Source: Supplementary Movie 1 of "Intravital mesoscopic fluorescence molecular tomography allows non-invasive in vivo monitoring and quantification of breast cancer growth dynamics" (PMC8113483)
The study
The authors develop a fluorescence tomography method to follow fluorescently labelled breast tumour cells in the mammary gland of living mice through intact skin. For imaging they made a non-surgical, vacuum-operated window (NIVOW), a metal ring with a coverslip placed on the skin and intended to stabilise the imaged region.

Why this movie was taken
It is the recording without the NIVOW; a companion movie shows skin with it. It is a single-panel, greyscale cross-section of the abdominal skin of a living mouse, made by optical coherence tomography (OCT). There is no fluorescent marker: brightness reports light scattered back from the tissue. The skin and the tissue layers under it are in view; individual layers are not labelled. The strain of this mouse is not stated. The recording lasts about 9.4 s; the printed clock, taken to be in seconds, runs from 0 to 9.271 in the usable frames. Scale bar (yellow, L-shaped) 100 µm; it is not stated whether this applies to both arms.

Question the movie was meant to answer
How does the position of the skin and underlying tissue behave over time, vertically and sideways, when no window is applied?

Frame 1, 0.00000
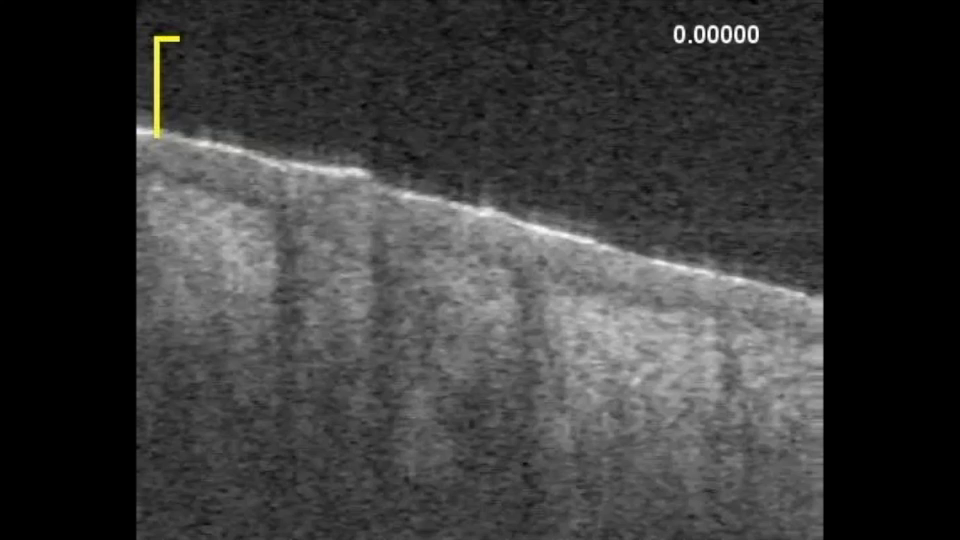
The skin here is a thin, soft sheet over the belly wall, so it rides on whatever the body beneath it does. In a living mouse the diaphragm pushes the abdominal wall outward with each breath and it then recoils. The heartbeat, gut movement and muscle tone can add smaller displacements. Loose subcutaneous tissue also lets mouse skin slide over the wall. Without the window, the recording asks how far these forces carry the skin and underlying tissue vertically and sideways, which matters for following tumour cells in the mammary gland over time.

At clock zero the skin lies as a continuous, sloping sheet. Its outer face scatters strongly where air meets keratinised stratum corneum. Beneath it, a greyer band about 45 µm thick is probably epidermis together with superficial dermis, since mouse epidermis alone is usually thinner than this. The brighter, grainy tissue below is probably collagen-rich dermis. Signal fades with depth as tissue scatters and absorbs the light, so deeper layers, including any gland, cannot be identified. Dark columns interrupt the dermis and are probably shadows from hairs or follicles, though blood vessels could also cast them; a small surface step near one may be a hair exit or lifted scale. These features give natural landmarks for sideways movement, and the surface for vertical movement. One frame cannot show the breathing phase.

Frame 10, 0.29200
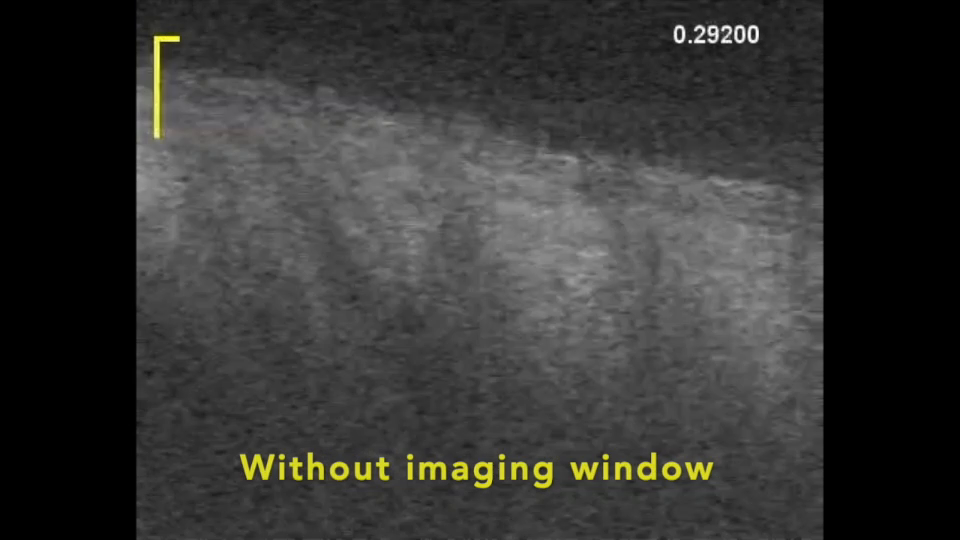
The skin has been caught by a sudden movement of the body beneath it, probably the start of a breath. Inspiration pushing out the abdominal wall would lift the overlying tissue together, and anaesthetised mice typically breathe in short bursts separated by quiet pauses. Here, the skin stays almost still until about 0.20, then rises within roughly 0.09 s. The surface lifts by about 60 µm at its higher end and about 100 µm at its lower end, flattening the slope, so the sheet tilts as well as rises.

The dark shadow columns and the bright dermal patches between them also shift toward the higher end by about 11% of the imaged width, so the skin slides sideways as it lifts, or the wall carries it that way. The sharp stratum corneum line and the superficial band beneath it blur, most likely because the tissue moves during each scan rather than because its structure changes. A muscle twitch could look the same; only repetition would favour breathing.

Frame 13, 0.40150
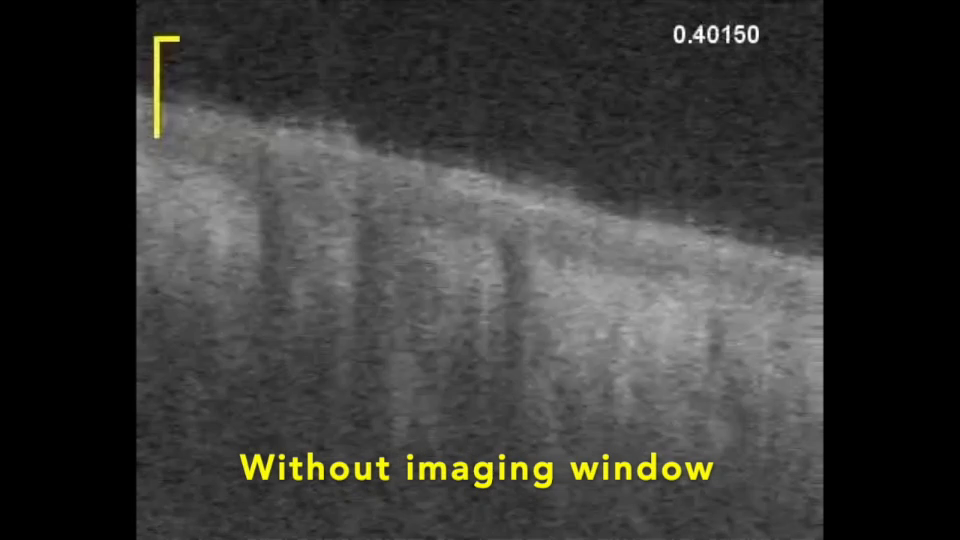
The abdominal wall completes its outward push and then recoils, carrying the skin with it. The surface rises another 80–85 µm to a high point near 0.33, then drops by about 115 µm at its higher end and 145 µm at its lower end by 0.40. It still lies roughly 30–35 µm above its starting level, and its slope has steepened again. This rise and prompt fall fit inspiration followed by largely passive expiration, as the stretched chest and belly wall spring back. A twitch remains possible after only one excursion.

At the high point the stratum corneum line and the superficial band beneath it become crisp again, probably because the tissue slows as it reverses. That supports motion, not structural change, as the cause of the earlier blur. The dermal shadows have by then slid about 16% of the imaged width toward the higher end. By 0.40 they are back within 1% of their starting places, although the skin is still raised, so the sideways movement reverses sooner than the vertical one.

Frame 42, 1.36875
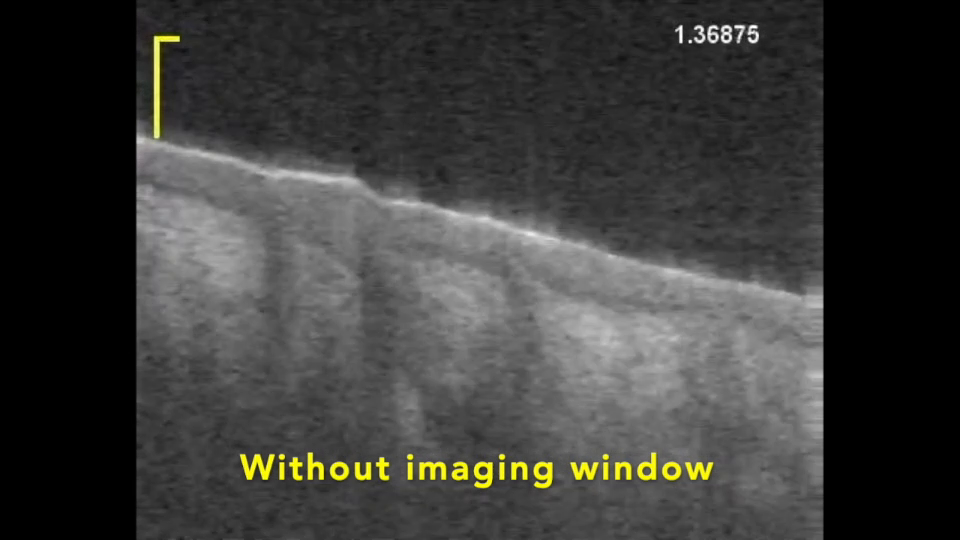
The abdominal wall finishes its recoil and enters a long quiet phase, as expected if expiration is followed by the passive pause typical of anaesthetised mice. The skin falls about 30 µm by 0.57, roughly back to its starting level, then creeps down another 13–15 µm by about 1.0 and holds, perhaps as the stretched tissue relaxes. With the tissue nearly at rest, the stratum corneum line, superficial band and dermal grain are sharp.

The skin is not quite still. The whole sheet bobs by about 4 µm roughly ten times a second. A mouse heart can beat that fast, even under anaesthesia (PMC9185494), so a transmitted heartbeat is possible, though vibration of the apparatus would look the same.

The three main dermal shadows hold almost the same sideways position throughout. The skin therefore slides little between excursions, and its loose attachment seems to let it return elastically.

By 1.37 the dermal grain softens and the surface edges up by several micrometres. This may be the start of the next push, which would put breaths a little over a second apart, plausible under anaesthesia, but so small a shift does not yet establish a rhythm.

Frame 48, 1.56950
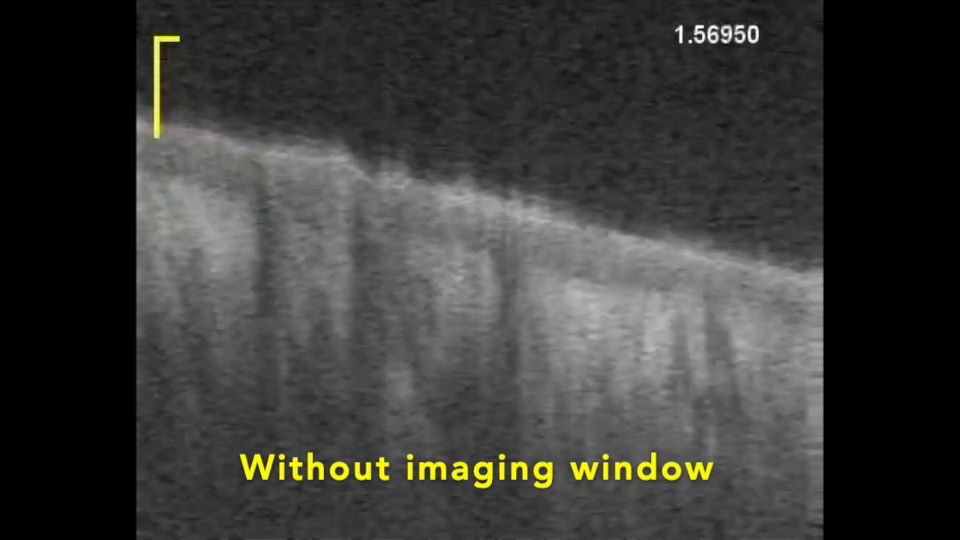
The abdominal wall makes a second push and recoil, and the close repetition makes breathing the likeliest driver. The skin starts up just after 1.37, peaks near 1.46, about 1.1 s after the first peak, and has dropped most of the way by 1.53. That is roughly 53 breaths per minute, plausible for an anaesthetised mouse and far slower than its heartbeat. The lift is again at least 140 µm at the higher end, which leaves the field, and about 185 µm at the lower end, so an isolated twitch is now unlikely.

The dermal shadows and bright patches ride toward the higher end by about 16% of the imaged width, then return. They move early in both directions: about half their slide is done by 1.42, when the lift is only about 40%, and by 1.53 they are nearly home while the skin is still about 50 µm high. By 1.57 the surface remains 20–30 µm above rest. This elastic return suggests that the skin's attachments restore its position after each breath. Dark streaks newly distinct in the lower-end dermis may reflect a small remaining slip through the imaging plane.

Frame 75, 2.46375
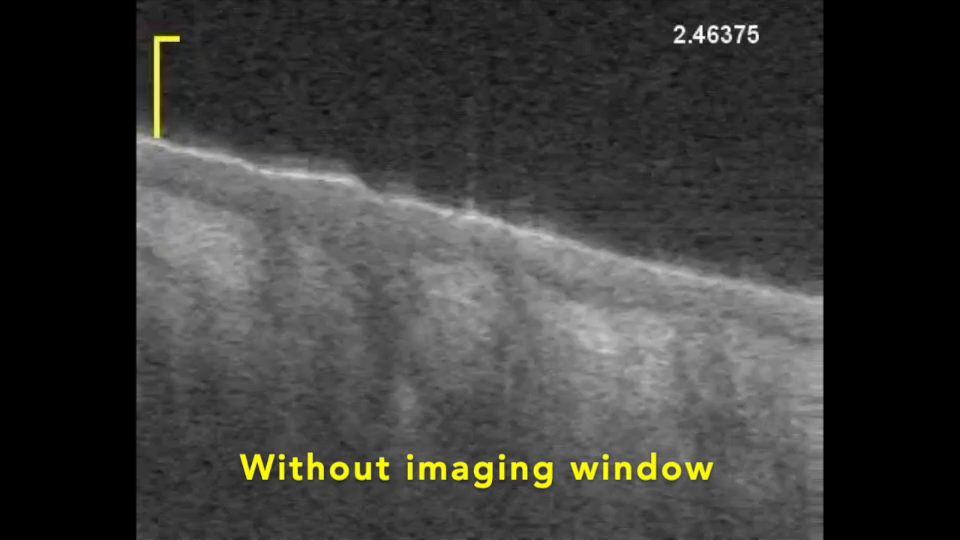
The abdominal wall settles into a second quiet phase that closely repeats the first, strengthening the case for a respiratory pause. The skin drops quickly at first, roughly 10 µm at its higher end and 20 µm at its lower end by 1.73. It then creeps down another 10–15 µm to its lowest level near 2.17, as expected if viscoelastic tissue relaxes after a fast elastic recoil. The stratum corneum line and dermal grain sharpen as movement slows.

The main dermal shadows stay near the same sideways position, but they change in slant and contrast while the surface barely moves. Some tissue probably slips through the imaging plane even at rest. The whole sheet also bobs by about 4 µm ten times a second, as in the first pause, so the pause is not complete stillness; a transmitted heartbeat is the likeliest bodily source, with vibration of the apparatus as the alternative.

By 2.46 the surface has risen by up to about 10 µm at its lower end and the dermal grain blurs again. The same change came at 1.37, about 1.1 s earlier, matching the interval between peaks, so a third breath is probably starting.

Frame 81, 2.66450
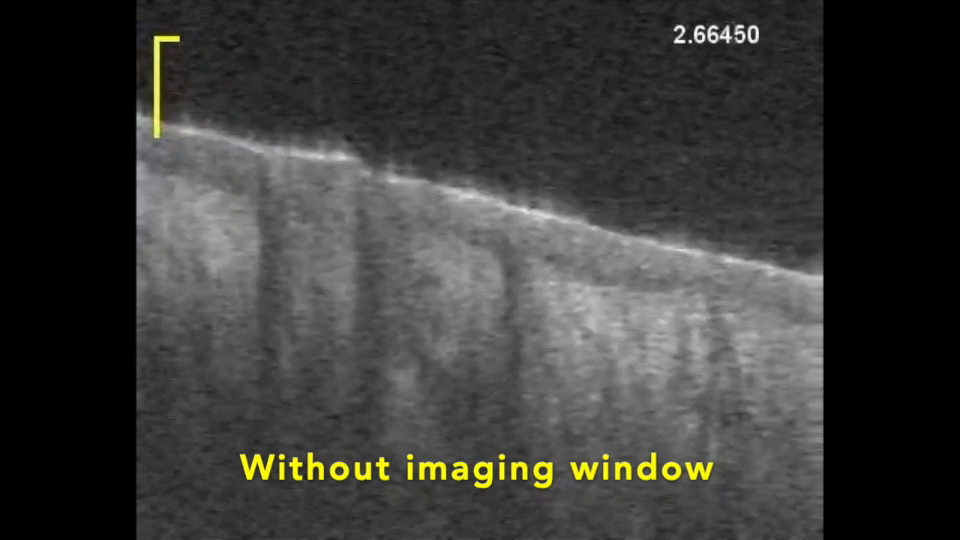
The abdominal wall completes a third push and recoil, confirming that the small rise at 2.46 was the start of a breath. The surface peaks near 2.57, about 1.1 s after the previous peak, having climbed roughly 125 µm at its higher end and 165 µm at its lower end. Three similar excursions at nearly equal intervals make respiration the strongest explanation.

The recoil is fastest at first: the lower end loses over 100 µm by 2.61, then both ends slow, leaving the skin about 20 µm above its 2.46 level. Such braking fits elastic tissue losing its restoring force near rest. Some apparent tilt may come from movement during each scan.

Dermal patches slide about 15% of the imaged width toward the higher end and are home again by 2.61, while the skin is still about 60 µm high. The lower-end streaks seen at 1.57 also reappear, so slip through the imaging plane probably follows a repeatable, reversible path with each breath.

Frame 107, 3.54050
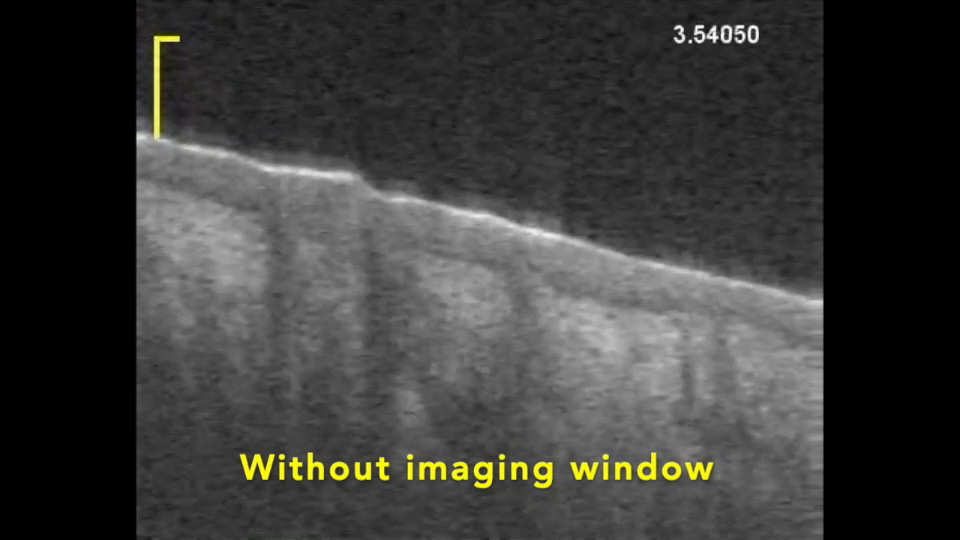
The abdominal wall enters a third quiet phase, and the skin again returns to nearly the same resting place. The surface loses about 10 µm by 2.81, then settles more slowly and unevenly, for a total drop of roughly 15 µm at its higher end and 20–25 µm at its lower end. This repeats the fast recoil and slow relaxation expected of viscoelastic skin and belly wall during a respiratory pause. Much of the unevenness is the same bob of about 4 µm, ten times a second, seen in the earlier pauses. It recurs whenever breathing stops, so heartbeat remains a good candidate, though steady vibration would also recur.

The three main dermal shadows drift together toward the lower end by under 2% of the imaged width, mostly by 2.97, then hold. The subcutaneous attachments therefore probably finish restoring sideways position early in the pause.

At 3.54 the dermal grain softens, about 1.1 s after the similar change at 2.46, but the surface is still near its lowest level. The blur may mark small sideways or out-of-plane motion as the next breath begins; no lift is visible yet.

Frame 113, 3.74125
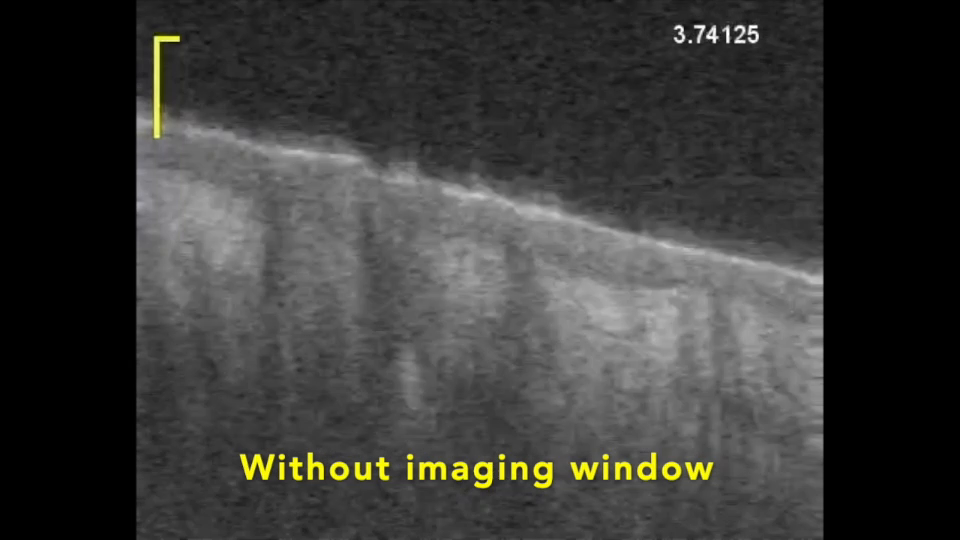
The abdominal wall makes a fourth push and recoil, so the softened dermis at 3.54 was probably the first sign of this breath. The skin peaks at 3.65–3.67, again about 1.1 s after the last peak, with the lower end lifted about 170 µm and the higher end roughly 130 µm. Such regular timing suggests a steady respiratory rhythm. By 3.70 most of the height is lost; the fall then slows, leaving the skin about 20–25 µm above rest at 3.74.

Sideways movement runs ahead of the lift. The bright dermal patches have covered about a quarter of their slide toward the higher end by 3.58, when the lift has reached only about 10–15% of its height. By 3.61 the slide is over 60% done and the lift under half. By 3.70 the patches are back, although the surface remains about 50 µm high. The skin therefore follows a loop, perhaps because chest or wall tension pulls it sideways before the belly bulges fully. Motion during each scan could exaggerate this.

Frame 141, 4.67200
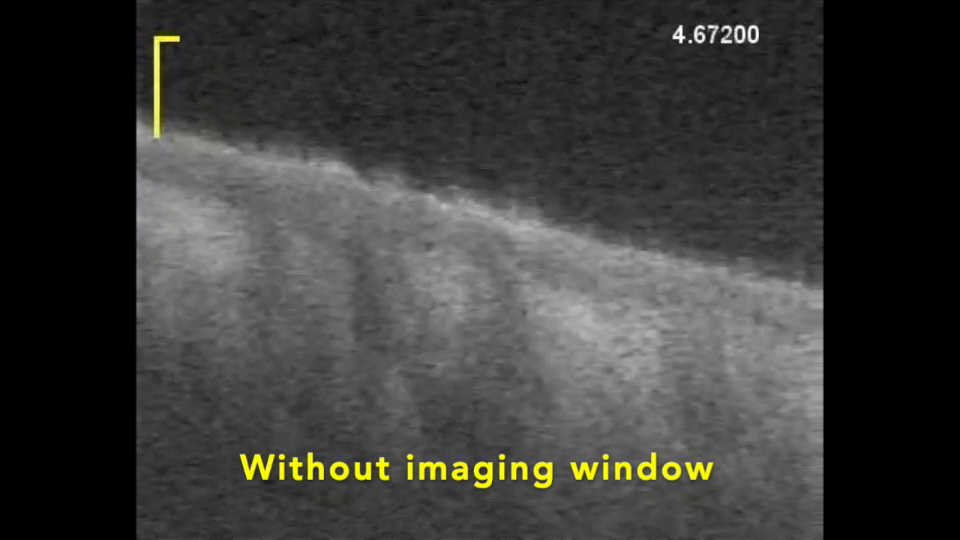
The abdominal wall passes through a fourth quiet phase and then starts a fifth push, which keeps the breathing rhythm steady. By 3.91 the skin has dropped about 12 µm at its higher end and 18 µm at its lower end. It then creeps down roughly another 10 µm by 4.51, again a fast recoil followed by slow relaxation. The stratum corneum line and dermal grain stay sharp through this pause, yet the third dermal shadow pales at 4.38 and darkens again by 4.51, probably from slight slip through the imaging plane.

By 4.67 the surface has risen about 10 µm at the higher end and 15–20 µm at the lower end, and the tissue blurs. This is about 1.1 s after the matching stage of the last breath. The dermal shadows and bright patches have moved 2–4% of the imaged width toward the higher end, a larger share of their usual slide than the lift is of its usual height. This supports the earlier suggestion that sideways pull leads the bulge, though blur limits the comparison.

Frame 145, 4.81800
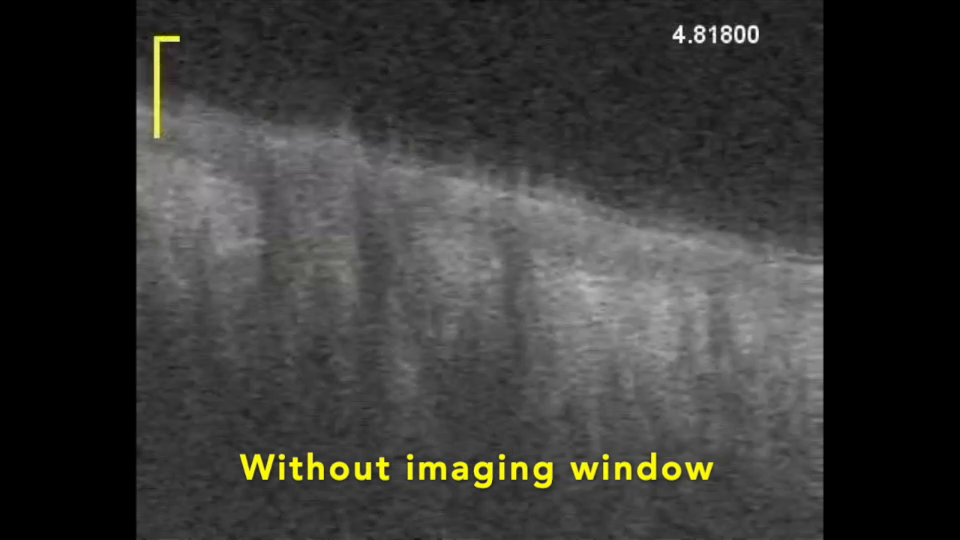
The abdominal wall completes the push that began at 4.67 and starts to recoil, giving a fifth breath on the same rhythm. The skin crests at 4.75–4.78, again about 1.1 s after the last peak. From its 4.67 level, the lower end climbs roughly 140 µm and the higher end at least 125 µm. The lower end may already be sinking at 4.78 while the higher end still rises, so the bulge may pass along the wall as a wave, although scan timing could mimic this.

The recoil is abrupt: the surface falls about 100 µm by 4.82, fitting passive elastic expiration. The main dermal shadows slide back by about 15% of the imaged width in that step, almost to rest, while the skin is still roughly 40–50 µm high. This supports the looped path suggested earlier. The lower-end dermal streaks reappear as after earlier breaths, so the slip through the imaging plane also probably repeats.

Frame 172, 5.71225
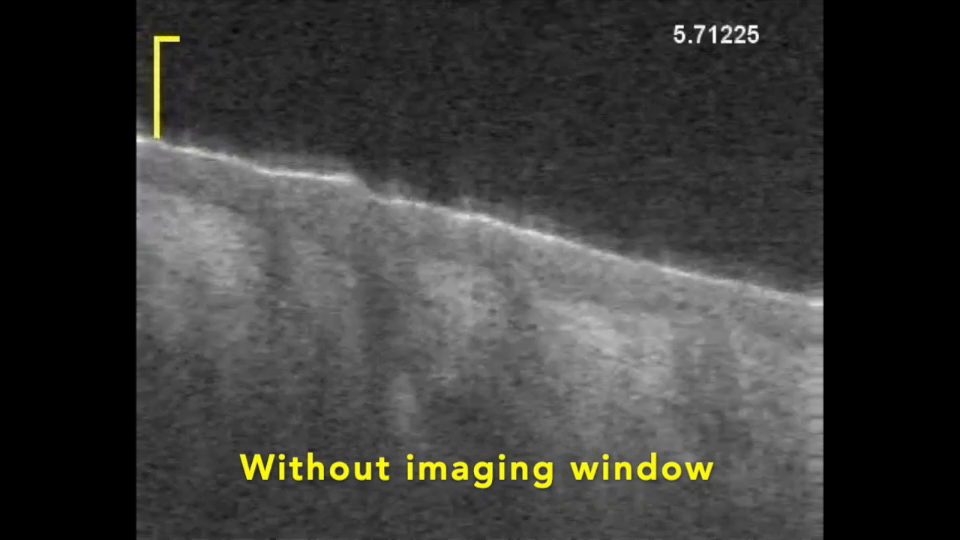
The abdominal wall finishes its fifth recoil and passes through another quiet phase, again a fast elastic return followed by slow relaxation. The surface drops about 20 µm at its higher end and 30 µm at its lower end by 4.95, then settles by roughly another 15–20 µm by 5.7, reaching its resting level.

The tissue is not fully still during this pause. The surface keeps its bob of about 4 µm ten times a second. The main dermal shadows shift sideways by only 1–2% of the imaged width, yet a small deep bright spot below the middle shadow fades by 5.11–5.27 and is back by 5.42. A reversible slip through the imaging plane would explain this. The fading is spread over several tenths of a second, far slower than the bob, so the two probably have different sources; muscle tone or slow drift of the scan are possible.

At 5.71 the dermal grain blurs and the third shadow pales, although the surface has barely risen. The same softening preceded the fourth breath, so a sixth is probably beginning, with sideways or out-of-plane motion leading the lift.

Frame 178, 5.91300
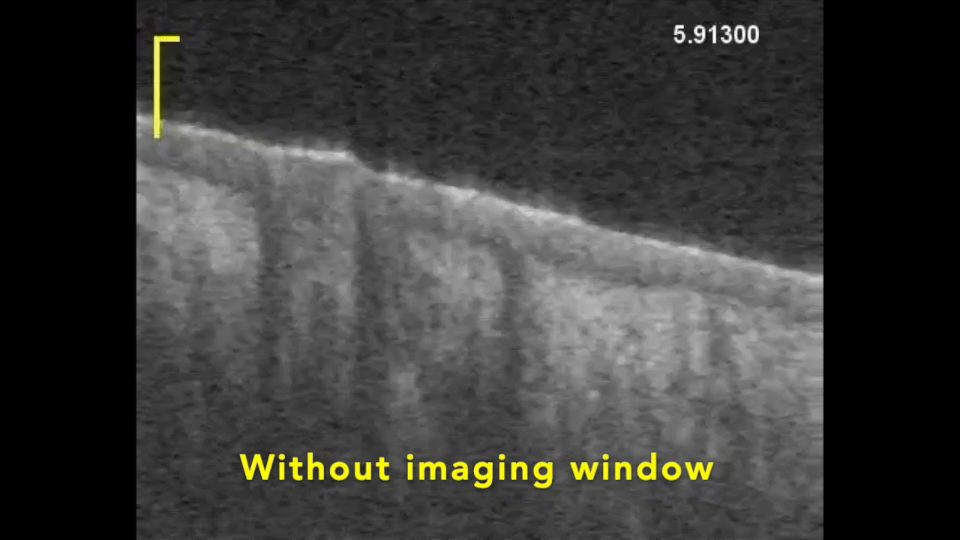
The abdominal wall completes a sixth push and recoil, so the softened dermis at 5.71 was again an early sign of breath. The skin peaks near 5.82, having risen about 125 µm at its higher end and 160 µm at its lower end. Six peaks about 1.1 s apart give roughly 55 breaths per minute, a steady rhythm.

The recoil is again the fastest phase, taking the lower end down about 95 µm by 5.86 before slowing, as expected of passive elastic expiration. The surface remains 20–30 µm above rest at 5.91, yet the main dermal shadows are already almost home by 5.86, with the skin about 60 µm high. This repeats the earlier sideways return. During the rise the slide again runs ahead: nearly 40% of it is done by 5.75, when the lift is 20–30%, and almost 90% by 5.79, when the lift is about 70%. Sideways pull therefore leads in both directions.

As movement slows, the superficial band and shadows sharpen and the lower-end streaks reappear, probably from the same reversible slip through the imaging plane.

